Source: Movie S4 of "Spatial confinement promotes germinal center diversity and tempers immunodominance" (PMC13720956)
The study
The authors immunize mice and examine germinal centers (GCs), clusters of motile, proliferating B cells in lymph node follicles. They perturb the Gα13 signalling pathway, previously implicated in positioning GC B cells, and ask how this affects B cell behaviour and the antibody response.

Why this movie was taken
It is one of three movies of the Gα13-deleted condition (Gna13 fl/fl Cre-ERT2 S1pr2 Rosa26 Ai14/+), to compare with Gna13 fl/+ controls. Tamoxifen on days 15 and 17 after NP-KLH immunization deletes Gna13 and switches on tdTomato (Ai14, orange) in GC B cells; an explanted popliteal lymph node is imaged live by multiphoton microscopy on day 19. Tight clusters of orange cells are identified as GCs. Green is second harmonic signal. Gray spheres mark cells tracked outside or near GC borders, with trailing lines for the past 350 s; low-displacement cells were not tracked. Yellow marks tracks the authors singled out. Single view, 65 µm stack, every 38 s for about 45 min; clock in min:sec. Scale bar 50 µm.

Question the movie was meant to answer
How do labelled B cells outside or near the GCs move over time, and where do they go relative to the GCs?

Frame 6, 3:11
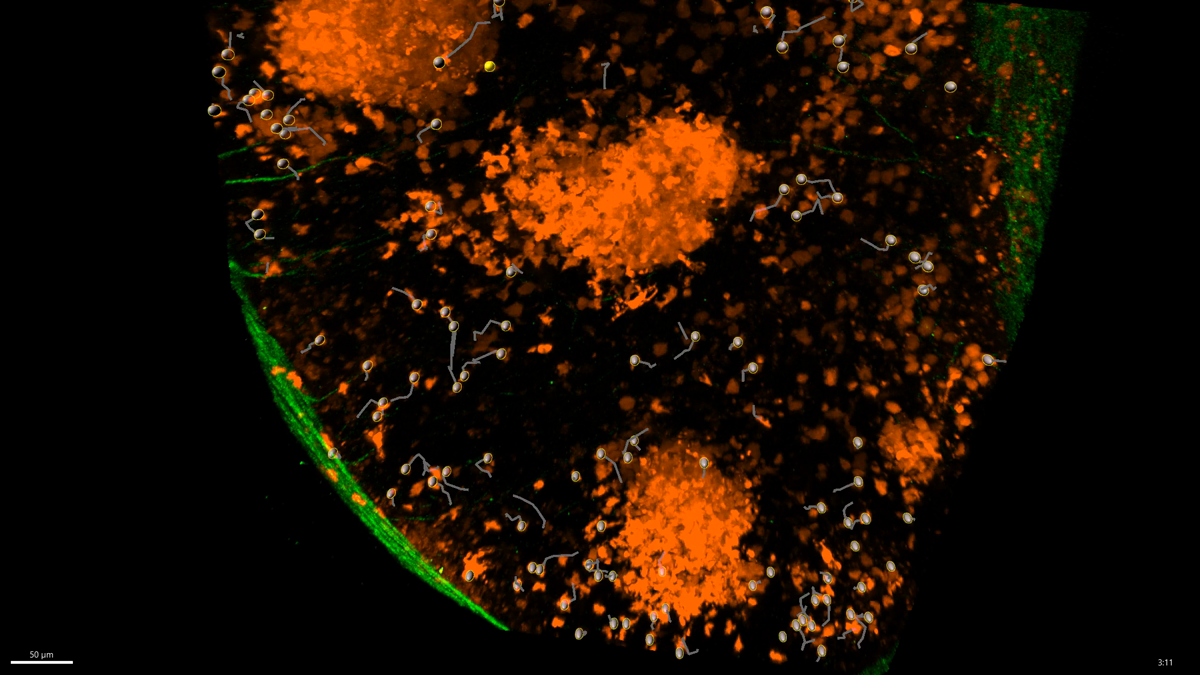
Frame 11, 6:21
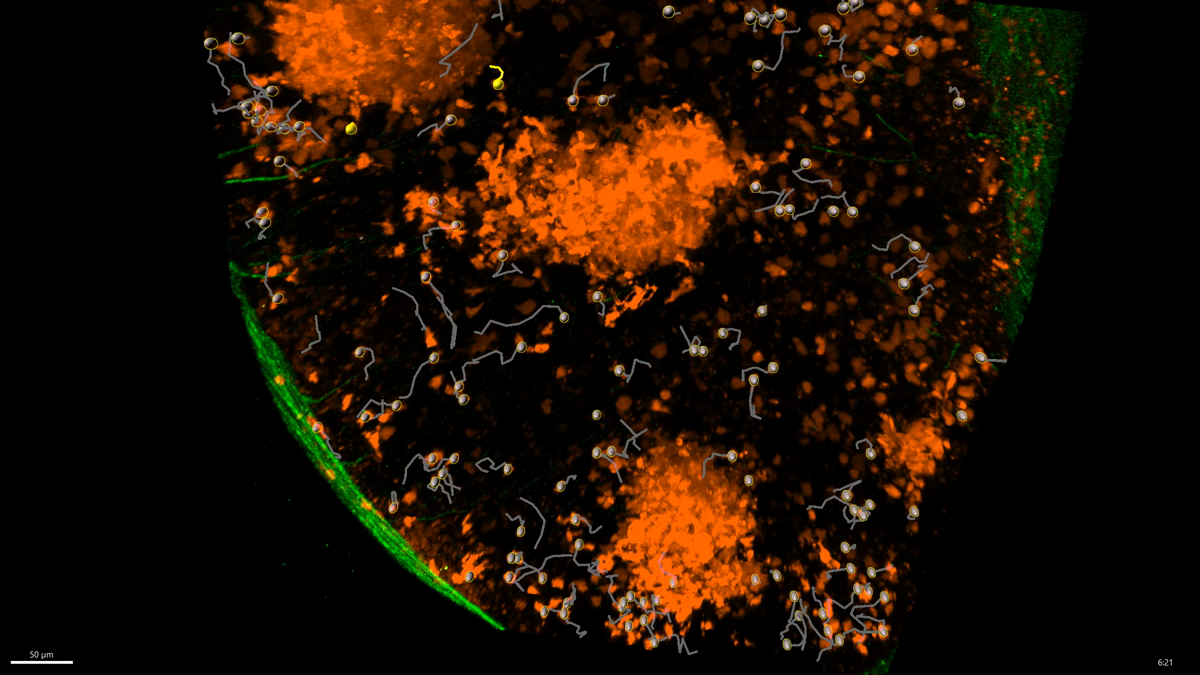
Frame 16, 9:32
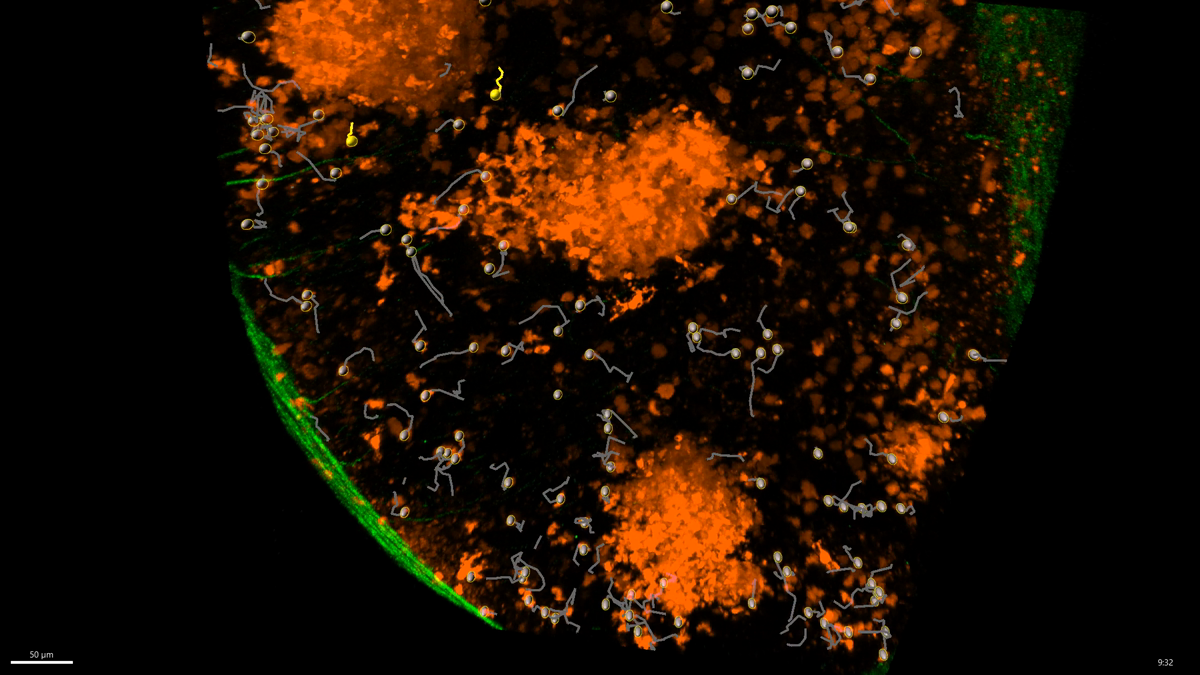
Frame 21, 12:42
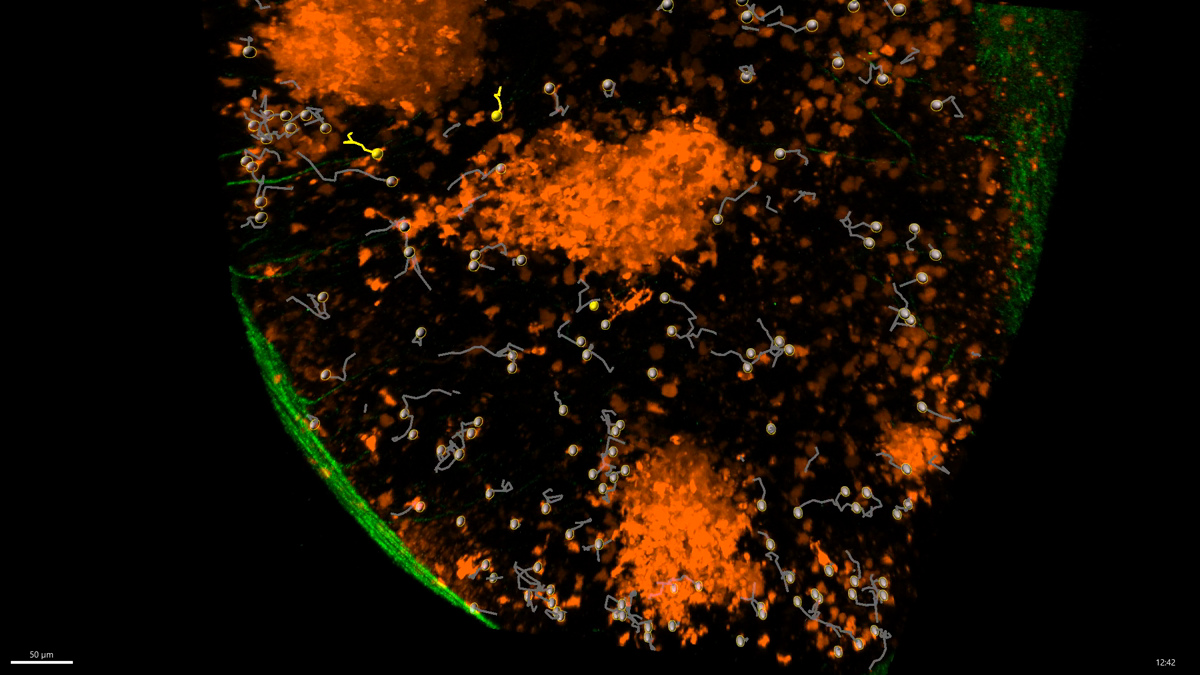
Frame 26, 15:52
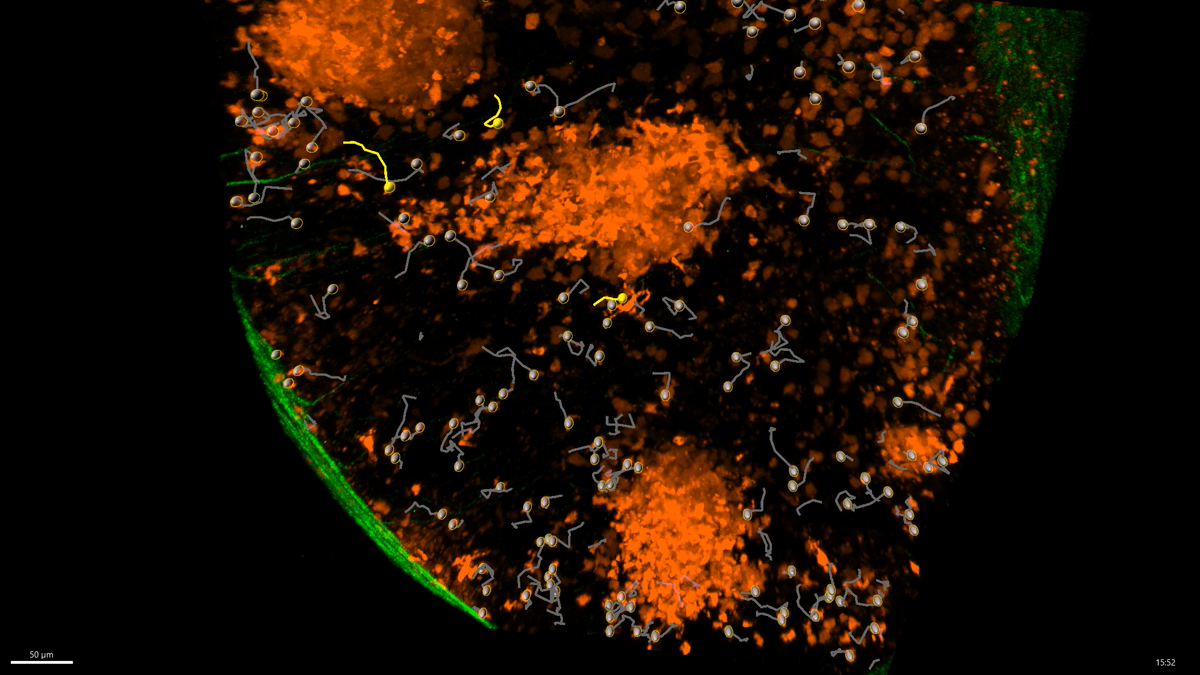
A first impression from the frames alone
Three Gna13-deleted cells go from one GC's surroundings to another GC by different styles of movement. The highlighted cells move from beside one GC to the edge or outline of another. One covers about 120 µm net, one about 60 µm along a winding path with hooks and backtracks, and one about 175 µm with a long persistent run. If loss of Gα13 only removed confinement, cells should mostly disperse. Arrival at a second GC suggests the released cells still read follicular attractants. The differing styles could mean that chance encounter and guided approach both contribute. Exit from the first GC is not seen, and entry into the second is uncertain in projection.

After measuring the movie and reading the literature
Released B cells wander between germinal centers
Three marked B cells lacking Gα13 travel from beside one germinal center to the projected edge or outline of another, as the paper already reports, and neither their arrival nor their different path shapes show that they were guided there.

What is not tested comes first: the movie gives no depth, no attractant was blocked, and attraction to the second germinal center in particular was not measured. The cause of the crossings is therefore open.

What is seen is sound. Germinal centers normally hold their B cells; with Gα13 deleted, labelled cells spread into the gaps, and three are coloured yellow. After drift correction, A winds from beside the top GC to the rim of the central one (63 µm net on 252 µm of path). B goes from the top GC border to 12-17 µm inside the central outline (125 µm net). C starts 14-32 µm outside the central GC and ends 9-14 µm inside the lowest outline (179 µm net), with a long straight run. Exit from inside the first GC is seen in 0 of 3, and entry in depth cannot be established.

Yellow is the authors' verdict: these tracks were scored as trafficking between GCs. Such tracks occur in 2 of 2 other deleted movies opened and in 0 of 2 controls viewed, as the paper reports. The crossing is not new.

The reader's added idea is that arrival suggests guidance, and that different styles suggest chance plus guidance. In this movie, gray steps show no preference for the nearest large GC at any distance to 120 µm; a bias of about 0.2 should have been detected, 0.1 perhaps not. Unguided walkers built from pieces of real tracks arrive by both winding and straight routes; B and C fall within their range and A just below. So differing styles do not require two mechanisms.

The number of crossings is ambiguous. Counting all 114 near-border fragment starts, unguided walkers predict 1.5-1.9 crossings against three marked. From a single snapshot of 16 cells they predict only 0.4-0.5, and simpler walkers that lose persistence predict almost none. From their own starts the chances are 12-13% for A, 2-4% for B and 0.2-1.2% for C. These figures go against pure chance, but the cells were chosen because they arrived, and the model both over- and undercounts. C also remains straighter than nearly all gray windows of equal length.

I favour ordinary persistent wandering without strong guidance (about 60%), filtered by which cells arrive. Weak or rare-cell guidance (about 20%) is not excluded. Deciding would need 3D tracks of all cells from exit to arrival, and attractant blockade.

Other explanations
1. Guided approach by follicular attractants (e.g. CXCR5/CXCL13): about 20%. For: C's straight run ends at a GC; low chance from own starts for B and C; low snapshot expectation. Against: no bias to the nearest GC among gray cells. Weak, rare-cell or second-GC-specific guidance is untested.
2. Two migration programmes, winding and directed: about 10%. For: 1 of 3 cells (C) exceeds the gray 99th percentile at 20 steps. Against: a single varied unguided population yields both winding and straight arrivals.
3. Projection or scoring error for at least one of the 3 cells: about 35%; can hold together with any of the others. For: starts mostly outside the border, C beside a bright reticular-shaped cell, 2D rendering only. Against: the paper describes tracks 'fading into the dense central GC mass'; analysis was in Imaris.
4. Tissue drift: rejected; about 15 µm in 45 min against 63-179 µm net after correction.

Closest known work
Nearest: PMC13720956 (source; opened): same cells, same crossing claim. Left as new: only the S4 test for direction toward GCs and the comparison with unguided walkers, both of which argue against or fail to show the proposed guidance.
PMC12637461 (opened, passages): human tonsil lineages move between GCs at about 1/50 divisions, biased to neighbouring follicles. Same theme of local spread; differs in being inferred from sequences, with no live tracks and no Gα13 loss.
PMC6070335 (opened, passages): Confetti imaging over days suggests inter-GC traffic of memory B cells; states that numerous prior studies indicate GC B cells do not traffic between GCs. No deconfined cells.
PMC11362015 (opened by word search; abstract): Gα13 confines GC B cells; about mesenteric GC proliferation.
PMC9072412 (abstract only): memory B cells emerging from GCs return toward the GC guided by CCL21; a precedent for guided return in another cell state.
PMC4689170 (P2RY8, FDC and confinement): not in the open collection, not read.

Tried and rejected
- Independent-step walkers, 2D and 3D: near-zero crossings, but they lose real persistence. Reported above as evidence against my reading, weighted less.
- Search for unmarked gray crossings: 0 found, but linked fragments are short (median 11 frames) and the linker did not follow the yellow cells, so this negative does not count.
- Sphere colour as a depth cue for A, B and C: no usable change.
- First head detector picked up trail junctions; replaced by template matching.
- Not run: direction test in S5, S6 and controls; direction toward the second GC only; 3D test (no stacks).
- Figure images: not available.

